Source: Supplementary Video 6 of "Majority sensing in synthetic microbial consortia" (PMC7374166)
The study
The authors build two-strain Escherichia coli consortia in which the strains signal to each other with two orthogonal quorum-sensing molecules, and test how gene expression in each strain relates to the make-up of the population.

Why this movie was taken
It is one replicate of a consortium followed in a microfluidic device with small cell-trapping chambers off to the side of a media flow channel, where strain proportions can vary over time. Each strain makes one signal; the other strain's signal induces its fluorescent protein (sfCFP in the cyan strain, sfYFP in the yellow strain) and represses its own signal synthase. Both proteins carry degradation tags. The strains were mixed equally before loading and fed fresh LB with xylose, without IPTG or ribose. Frames merge phase contrast (grey), cyan and yellow fluorescence, 100x oil objective, one every 6 min; printed clock 0 to 666 min. Scale bar 50 µm. Colour reports expression; a non-fluorescent cell may belong to either strain.

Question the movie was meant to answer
Does fluorescence of each strain change over time in the trap, and how does it relate to the space each strain occupies?

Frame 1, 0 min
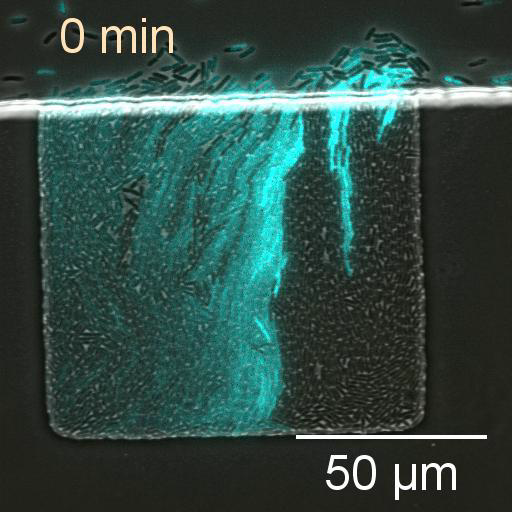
Two E. coli strains share a trap open only at the flow channel, each controlling the other through a diffusible quorum-sensing signal. A strain that receives its partner's signal makes its fluorescent protein and represses its own signal synthase, so the pair is wired for mutual inhibition, like a toggle switch split between two populations. Degradation tags and dilution by growth keep fluorescence close to recent expression. Because dividing cells push neighbours out into the flow, the space each strain holds can drift, and the experiment asks whether expression follows.

The trap is already packed, with cells spilling from its mouth and lineages drawn into files pointing toward the exit. The cyan strain is expressing sfCFP across somewhat more than half the chamber, while no sfYFP is evident. The non-fluorescent block beside it is probably yellow strain in its uninduced state, with its synthase derepressed and supplying the signal. Expression supports this: sfCFP is strongest along the border with that block and in the thin files embedded within it, and fades toward the far side wall, as expected if signal falls with distance from its producers. Cell-to-cell differences in induction could contribute, and the dark files within the sfCFP region cannot be assigned to a strain.

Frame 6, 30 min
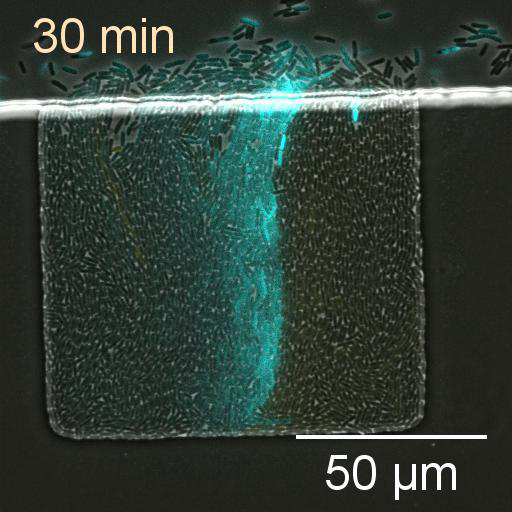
The consortium is starting to change expression state while the main border barely moves. The cyan strain loses sfCFP from the far side inward, leaving a dimmer band along the border, where the partner's signal should be highest. Reduced synthesis, with tagged-protein degradation and dilution by growth, can explain a fade this fast. Faint sfYFP now appears in the formerly dark block, supporting its identity as yellow strain. A thin file deep in cyan territory lights up slightly earlier, by about 18 min, so at least one dark file there was yellow strain too. Outflow drains the other dark files through the mouth, a few turning faintly sfYFP-positive on the way, so the cyan strain probably also loses scattered signal producers from its midst.

These opposite trends fit mutual inhibition: cyan-strain cells receiving less signal probably derepress their own synthase, inducing sfYFP in the yellow strain and repressing its synthase, which weakens sfCFP further. Relaxation from pre-loading conditions could have started the shift. Growth separately expels most of the bright cyan-strain file embedded in the yellow block, its inner tip retreating steadily toward the mouth, so that loss is displacement rather than switching off.

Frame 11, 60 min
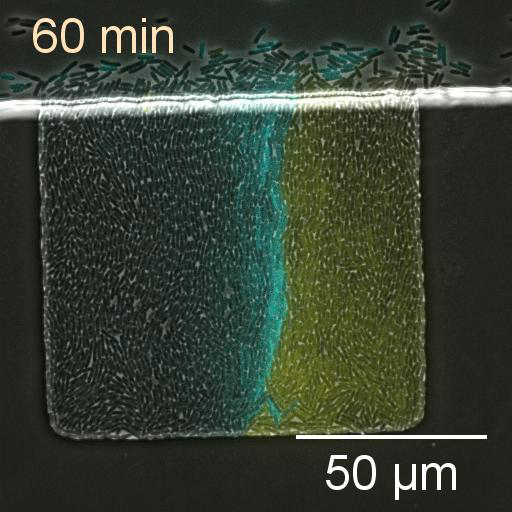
The consortium is completing its switch: the yellow strain turns on sfYFP across its whole block, gradually at first and then steeply after about 48 min, while sfCFP shrinks to a dimmer band roughly 10 µm wide along the border. The border itself hardly moves, so changing territory cannot account for the switch. Instead, the larger cyan strain has probably derepressed its synthase, and its signal now spans the smaller block and shuts down the yellow strain's synthase. The remaining sfCFP band suggests that some yellow-strain signal still reaches its nearest neighbours, although residual protein may contribute.

sfYFP is strongest in the interior and near the border, and weaker toward the mouth and far wall. This fits signal supplied across the border and washed out by channel flow.

Growth meanwhile pushes the thin yellow-strain file out of cyan territory, its inner tip retreating to the mouth until it is almost gone, which leaves two nearly unmixed blocks.

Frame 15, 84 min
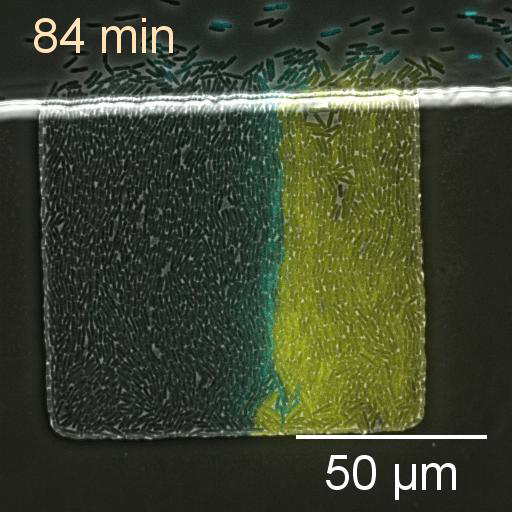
The consortium is deepening its new state, so the switch I described as completing at 60 min was still under way. The yellow strain keeps raising sfYFP in every frame, most strongly along the deep part of the border and less toward the far side wall, as expected if the cyan strain's signal comes across the border. sfYFP also rises toward the mouth, so washout there evidently no longer prevents induction.

The cyan strain dims its border band over the same 24 min, and its interior goes almost dark. The territories barely change, with the border only straightening slightly, so this is reduced expression rather than cell loss. Stronger repression of the yellow strain's synthase would probably starve these cells of signal.

A few cyan-strain cells wedged among yellow-strain cells near the back wall retain sfCFP, which suggests that some inducing signal persists locally, although leftover protein could contribute. They stay put while cells nearer the mouth are expelled.

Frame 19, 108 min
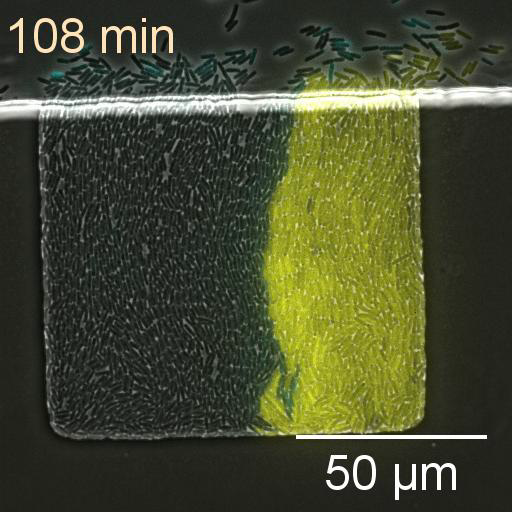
The consortium is locking into the yellow-on, cyan-off state. The cyan strain steadily loses its last border band, and by 108 min only a faint trace of sfCFP remains even right beside the yellow strain. Because this strip still touches its partner, its fading suggests that the yellow strain now makes too little signal to induce even its nearest neighbours, as expected if its synthase is strongly repressed. sfYFP keeps rising throughout the yellow block and stays strongest along the middle of the border, closest to the presumed cyan-strain source.

Growth is now bending the border: yellow-strain cells bulge about 4–5 µm into cyan territory at mid-depth, while cyan-strain cells gain a similar width near the mouth. These shifts largely offset each other, so territory still cannot explain the expression change. They probably reflect uneven growth pressure and outflow.

The wedged cyan-strain cells near the back wall also dim but remain the brightest in the trap, so leftover protein or a little local signal could still contribute.

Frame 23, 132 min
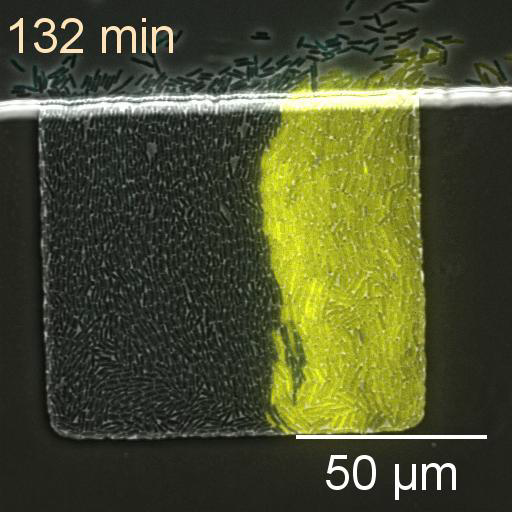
The consortium holds its yellow-on, cyan-off state and clears the last of the losing reporter. The cyan strain's border strip fades gradually until sfCFP is almost undetectable, even beside the yellow strain. Degradation and growth dilution are probably removing leftover protein with little new synthesis. The yellow strain is still raising sfYFP, by roughly a quarter across its block over these 24 min and only a little more slowly than before, so induction has not yet reached a plateau. sfYFP is strongest along the border, with a bright streak near the wedged cyan-strain cells that could reflect local signal or related cells inheriting high expression.

Growth now reshapes the border: division pushes the yellow-strain bulge about 20–25 µm toward the mouth, so the yellow strain gains a few micrometres there while the cyan strain gains a similar width deeper in the trap. Total territory again changes little.

The wedged cyan-strain cells, which I described as staying put at 84 min, are now also carried toward the mouth as their file lengthens. They keep dimming, which favours fading residual protein, though a little inducing signal may remain.

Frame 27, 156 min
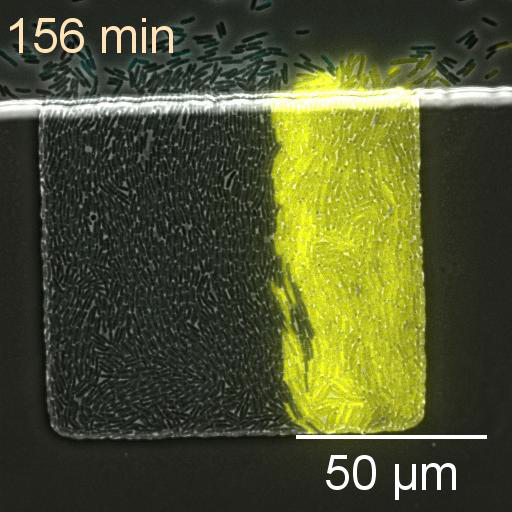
The consortium stays locked in its yellow-on, cyan-off state, and growth is now the most obvious change. The cyan strain shows essentially no sfCFP inside the trap, even beside its partner, so the yellow strain's synthase probably remains repressed. sfYFP still climbs by roughly a sixth over these 24 min, across the whole block and even by the far side wall and the mouth. It stays highest along the border, where the cyan strain's signal should be strongest, so induction is still building everywhere.

Division pushes the yellow-strain bulge out through the mouth by about 144 min, leaving a straighter border. The cyan strain gains roughly 3–4 µm at mid-depth and about 6 µm near the back wall, while the yellow strain gains only 2–3 µm at the mouth. The yellow strain thus loses a little territory while its expression rises, so space and fluorescence are not moving together here.

The bright sfYFP streak travels about 20 µm toward the mouth with its cells, favouring inherited high expression over a fixed local signal. The wedged cyan-strain file also advances and lengthens, and is now almost dark, supporting the residual-protein explanation.

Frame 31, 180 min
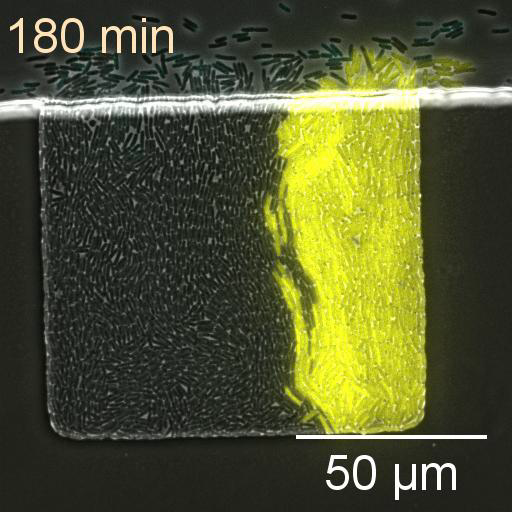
The consortium keeps its expression state while the yellow strain loses ground. The cyan strain gains about 2–5 µm along the mouth and 6 µm along the back wall, yet sfYFP does not fall. It brightens by a further tenth or so throughout the block, from the border to the far side wall. This fits a cyan strain that still makes ample signal, reaching the whole of its partner's block. The cyan strain's sfCFP stays off even beside its partner, so the yellow strain's synthase is probably still repressed.

Growth explains the reshaping. The bright sfYFP streak moves roughly 15–20 µm toward the mouth and tilts sideways as its cells turn across the outflow, probably because files buckle under uneven growth pressure. This again favours high expression carried with the cells.

The wedged cyan-strain file slides forward and joins its own block near mid-depth, partly separating thin yellow-strain files from theirs. Those files stay strongly sfYFP-positive among cyan-strain cells, while the cyan-strain file stays dark beside yellow-strain cells, so contact alone does not restore sfCFP.

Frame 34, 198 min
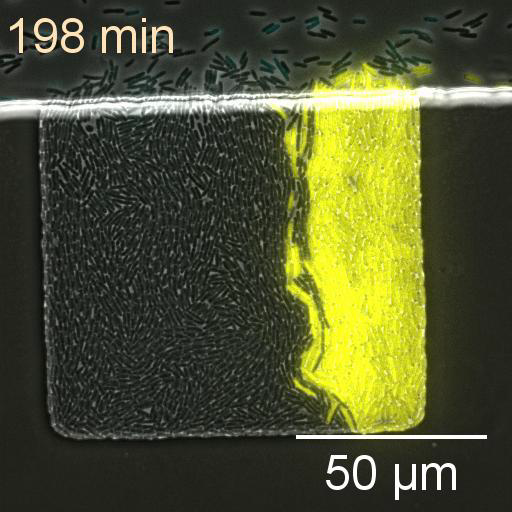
The consortium stays yellow-on, cyan-off while growth takes more of the yellow strain's territory. The cyan strain gains about 7 µm at the mouth, mostly after 186 min, and a similar width at the back wall, with less in between. Yet sfYFP holds or rises slightly, even toward the far side wall. A narrower block lies closer to the cyan strain's signal source, so shrinking would not be expected to weaken induction.

The yellow strain loses cells by outflow: its bulge and tilted bright streak slide toward the mouth and are gone by 192 min. Behind them, the once-wedged cyan-strain file lengthens to the mouth, cutting off thin yellow-strain files that remain bright. Uneven growth pressure probably drives this replacement, perhaps with a growth cost of strong sfYFP expression, which the movie cannot test.

The cyan strain's advancing files stay dark on both sides of these neighbours, so the yellow strain's synthase is probably still repressed. A small group of cells at the mouth, far from the border, shows faint sfCFP at 186 min and has lost it or been expelled by 198 min, too briefly to mark a change of state.

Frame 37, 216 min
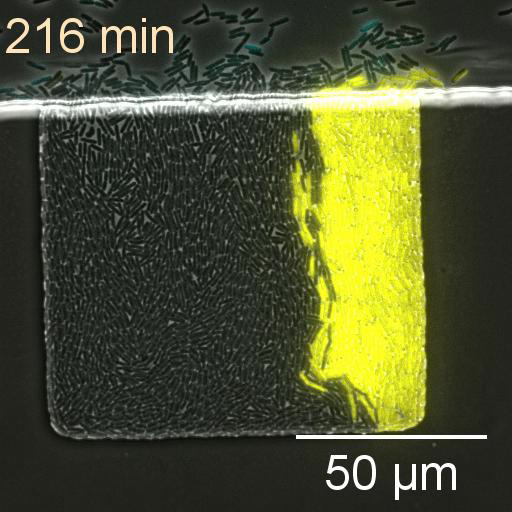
The consortium keeps its expression state while the cyan strain continues to displace the yellow strain from the back. The cyan strain advances about 5–8 µm along the back wall and a few micrometres at mid-depth, but the main border at the mouth hardly moves. Because growth carries cells from the back to the exit, ground gained at the back could later reach the mouth.

The yellow block's own outflow shows this conveyor: a small dark defect moves about 6 µm toward the mouth, then about 9 µm in the next 6 min, and leaves by 216 min. This acceleration is expected when each dividing layer adds to the push.

sfYFP still rises modestly, spreading its strongest zone toward the mouth, so less territory again accompanies higher expression. The yellow-strain files cut off beyond the border break into shorter pieces and lose their leading cells to outflow, but stay bright. The cyan-strain cells between them remain dark, so inducing signal is probably still scarce.

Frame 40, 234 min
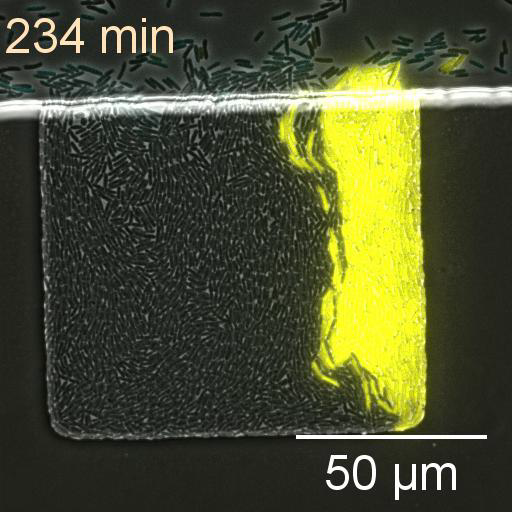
The consortium holds its yellow-on, cyan-off state while the cyan strain keeps narrowing the yellow block. The cyan strain advances by about 2 µm at the mouth, 3–6 µm in the front half and about 5 µm at the back wall, but hardly at all about two-thirds of the way back. This supports the idea that ground gained at the back is conveyed toward the exit, though sideways growth pressure probably contributes too.

The yellow strain still raises sfYFP modestly, filling in the dimmer zones by the far side wall and mouth. In a thinner block, every cell sits closer to the cyan strain, so its signal should reach them more evenly, although the brightest cells are now at the display's ceiling, which also flattens differences.

The detached yellow-strain files slide forward near the mouth and bow about 3–4 µm into cyan territory, probably buckling as neighbouring cells push unevenly. They stay bright, while the cyan-strain cells enclosed between them and the main block stay dark. Even with the yellow strain on both sides, these cells apparently receive too little inducing signal, consistent with a repressed yellow-strain synthase. From 228 min only a few cells at the mouth, away from the block, show a trace of sfCFP.

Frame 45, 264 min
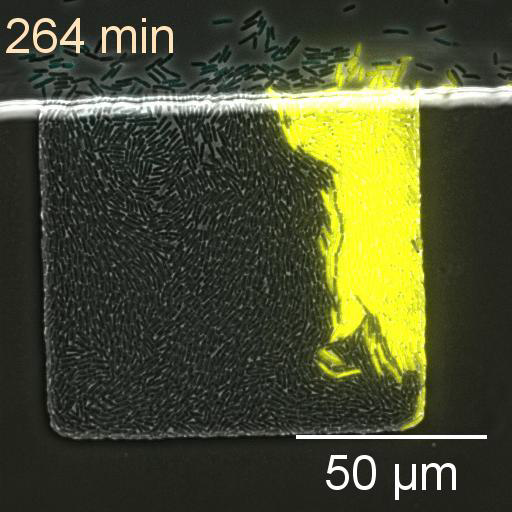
The consortium stays yellow-on, cyan-off while the cyan strain undercuts the yellow block from the back. Cyan-strain cells push along the back wall almost to the far side wall, leaving only a thin sfYFP strip in that corner. This threatens the yellow strain's foothold, because cells at the closed end push everything ahead of them toward the exit. The cyan strain also widens a wedge there, buckling thin yellow-strain files into a zigzag.

Near the mouth, outflow expels the bowed yellow-strain files and most of the cyan-strain cells they enclosed by 246 min. The yellow block then fans sideways, gaining about 7–9 µm at the mouth between 258 and 264 min. Its cells turn across the outflow, so this sudden gain is probably buckling under growth pressure rather than faster division. Mouth width is thus a poor guide to which strain is winning.

sfYFP remains strong and looks nearly uniform, though about half the block is at the display's ceiling, so further induction would be hidden. sfCFP stays off even in the newly intruding cyan-strain cells, consistent with continued repression of the yellow strain's synthase. Only small, intermittent patches of cells at the mouth, away from the block, show a trace of it.

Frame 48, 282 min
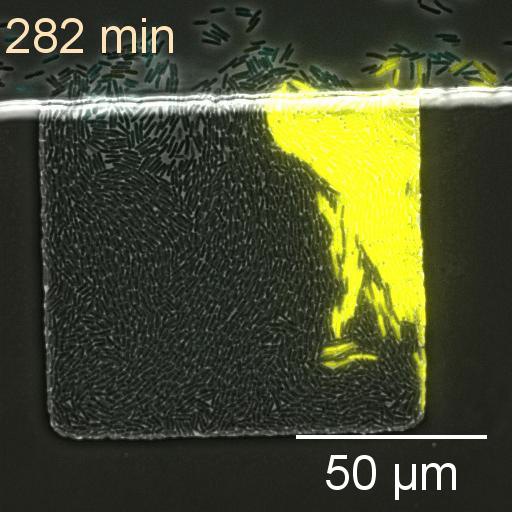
The cyan strain is completing its takeover of the closed end, so the yellow strain is losing the position from which it could replenish its block. The main yellow block's back edge retreats about 9–10 µm toward the mouth, and its remnant in the corner thins to a one- or two-cell strip along the far side wall, pulling out of the corner itself.

Growth from behind drives this: the tip of the cyan-strain wedge advances about 5 µm per frame, splitting the yellow block's rear. A few dark cells beside the far wall ride about 15 µm in the same direction, so whole files are moving. Detached yellow-strain files at the rear rotate across the outflow, probably squeezed between cyan-strain populations.

At the mouth, the yellow strain narrows and then refans to slightly beyond its earlier width, about 41 against 37 µm, masking its loss behind. sfYFP stays strong even in isolated files, although saturation could hide small changes. Cyan-strain cells among them remain dark, and only a few cells at the mouth, away from the block, carry a trace of sfCFP, so the expression state has not followed this redistribution.

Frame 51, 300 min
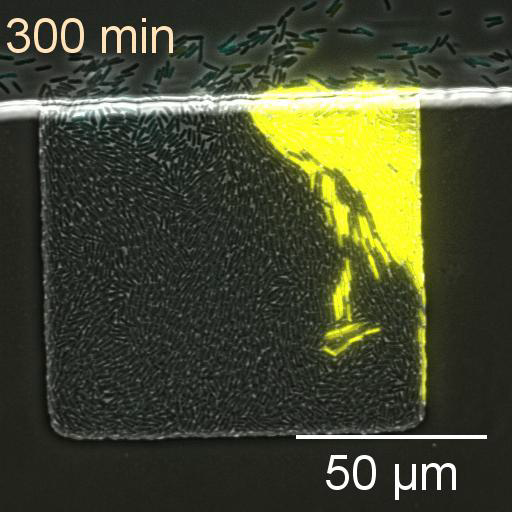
The cyan strain is now pushing the main yellow block out of the trap from behind, faster than the block can regrow. The block's back edge retreats about 12–14 µm toward the mouth, tapering it into a triangle. Cyan-strain files slide forward about 6–8 µm per frame at mid-depth, splitting it from its detached files. Movement is much slower nearer the closed end, where the sideways-lying yellow-strain files shift only 2–3 µm, as expected when each dividing layer adds to the push.

By 294 min, cyan-strain cells also cut across a yellow-strain file, stranding its rear fragment. That fragment and the strip on the far side wall are now the yellow strain's only footholds behind the block. Its mouth width fluctuates and ends slightly larger, again hiding the loss.

sfYFP stays strong everywhere, while cyan-strain cells along the border remain dark. The earlier traces of sfCFP near the mouth spread from 288 min into a faint zone of cyan-strain cells, away from the yellow block. Local partner signal explains this poorly, and signal or cells carried by channel flow might contribute.

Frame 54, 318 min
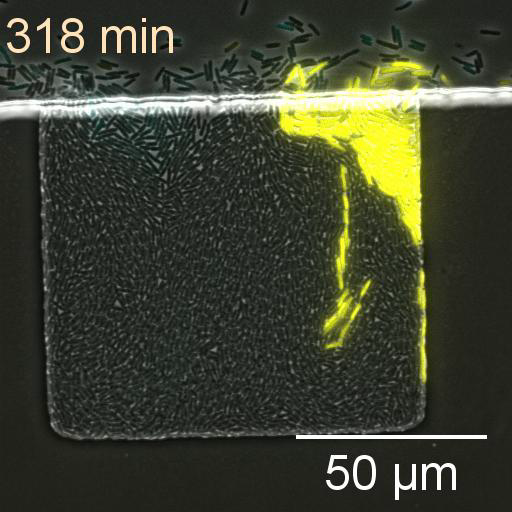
The cyan strain keeps driving the yellow strain out, and the loss now shows at the mouth too. The yellow block's back edge retreats about 13 µm along the far side wall, and its mouth width shrinks from about 44 to 37 µm, about half of it in the first 6 min. Its detached front files are pressed toward the block and largely swept out or absorbed into its edge by 318 min.

The yellow strain's rear footholds are being drawn into the outflow. The stranded fragment stretches into a nearly single-cell file whose tip advances about 25 µm, while the sideways-lying cells behind it rotate toward the exit, as expected in accelerating growth-driven flow. Cyan-strain cells also sever the wall strip from the block.

sfYFP stays strong even in single files, so cyan-strain signal probably remains plentiful. Cyan-strain cells beside them stay dark, but the faint sfCFP zone near the mouth, away from the block, roughly doubles in area. Dim fluorescent cells passing in the channel make upstream signal plausible, though better nutrient access there could also raise basal expression.

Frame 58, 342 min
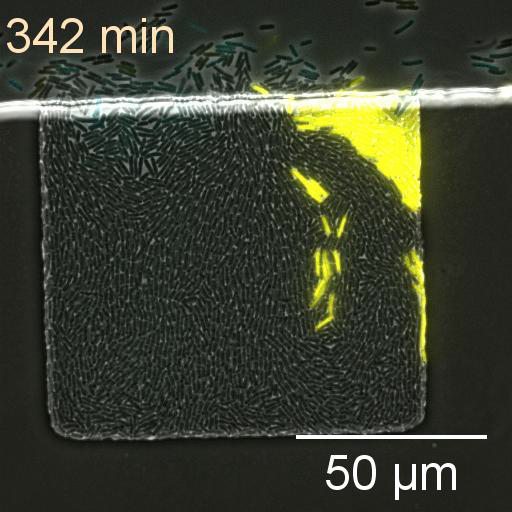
The cyan strain keeps eroding the yellow block, but more slowly. The block's back edge retreats about 9 µm toward the mouth, mostly by 330 min, and its mouth width drops from about 37 to 30 µm by 324 min, then regains a few micrometres. Cyan-strain files now curve along its edge toward the middle of the mouth, so much of their outflow probably bypasses the block while its own growth partly offsets the push.

The yellow strain's stranded file reaches the mouth by 330 min, then breaks up as cyan-strain cells slip between its members. Its leading cells are swept away, while its rear moves only about 5 µm and keeps a foothold, as does the wall strip.

sfYFP stays strong even in isolated cells, so cyan-strain signal still appears plentiful, and most cyan-strain cells beside them stay dark. The faint sfCFP zone elsewhere along the mouth grows a little further. A few dark or faintly sfCFP-positive cells are lodged in the block's mouth corner throughout, probably carried in by channel flow, and the yellow-strain cells around them are dimmer, perhaps from signal washout.

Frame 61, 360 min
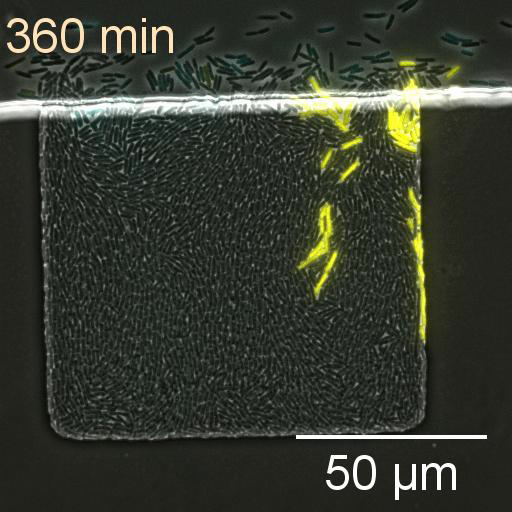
The cyan strain breaks through the yellow block and opens its own exit to the channel, so the slowdown I noted at 342 min was only temporary. The block's back edge retreats about 7 µm by 348 min. Then, by 354 min, cyan-strain files cut a gap roughly 10 µm wide to the mouth, leaving one yellow-strain remnant at mid-mouth and another against the far side wall. Pressure from growth behind probably forced the thinning block apart and expelled its centre. The wall remnant loses about another 8 µm of depth by 360 min.

The yellow strain's rear footholds are drawn along too: the stranded file's leading cells turn and scatter, its rear advances about 8 µm, and the wall strip stretches toward the mouth.

Isolated yellow-strain cells remain strongly sfYFP-positive. The mouth remnants look less uniformly bright, perhaps from signal washout or simply less overlapping glow. Adjacent cyan-strain cells stay dark, so even this collapse of territory has not changed the expression state.

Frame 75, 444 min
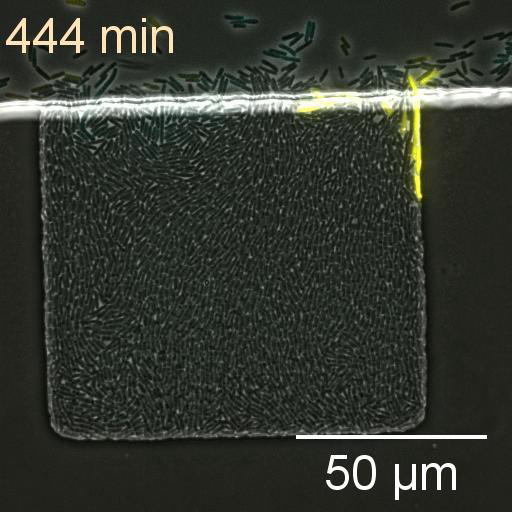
The cyan strain has almost cleared the yellow strain from the trap. Outflow expels most of the yellow-strain remnant against the far side wall by 372 min. The stranded file curls across the flow by 390 min, then reaches the mouth, where sideways-lying sfYFP-positive cells linger through 444 min, probably because they are pinned by cells pushing from behind.

The wall strip is the last foothold behind the mouth. Its front segment leaves by 414 min, while its rear end creeps about 6 µm by 390 min, then about 10 µm by 414 min and 19 µm more by 432 min, as expected for growth-driven flow that accelerates toward the exit. The rear then nearly stops, as the strip thins and extends through the mouth.

The strip stays strongly sfYFP-positive, so losing territory has not switched it off. A few cells at the mouth corner are dimmer, possibly through signal washout. The cyan-strain interior remains dark: with so few partners left, scarce signal could now itself keep sfCFP off, alongside synthase repression. Faint sfCFP near the mouth is at its most extensive between about 370 and 420 min and then contracts. It peaks as the yellow strain nears its minimum, so local partners explain it poorly.

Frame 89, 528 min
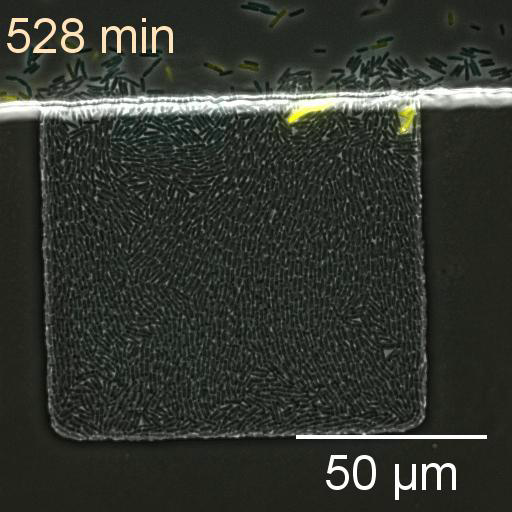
The cyan strain now holds almost the whole trap, and the yellow strain survives only as two small clusters at the mouth. The wall strip's slowdown was temporary: its rear moves about 10 µm toward the exit by 456 min, and outflow carries the strip away by 474 min. I called that strip the last foothold at 444 min, but the sideways-lying mouth cells outlast it.

The mid-mouth cluster shortens by 486 min, then holds at roughly 11–14 µm. It thickens as its inner tip drifts about 3 µm deeper, so its growth probably balances loss to the channel. Neighbouring cyan-strain cells lie crosswise beneath it, apparently diverting their outflow around it. The corner cluster also persists and broadens slightly.

The mid-mouth cells keep strong sfYFP, which argues against washout limiting induction there. The corner cells are patchier. Cyan-strain cells beside both clusters stay dark, while faint sfCFP persists farther along the mouth, so it still does not track local partners.

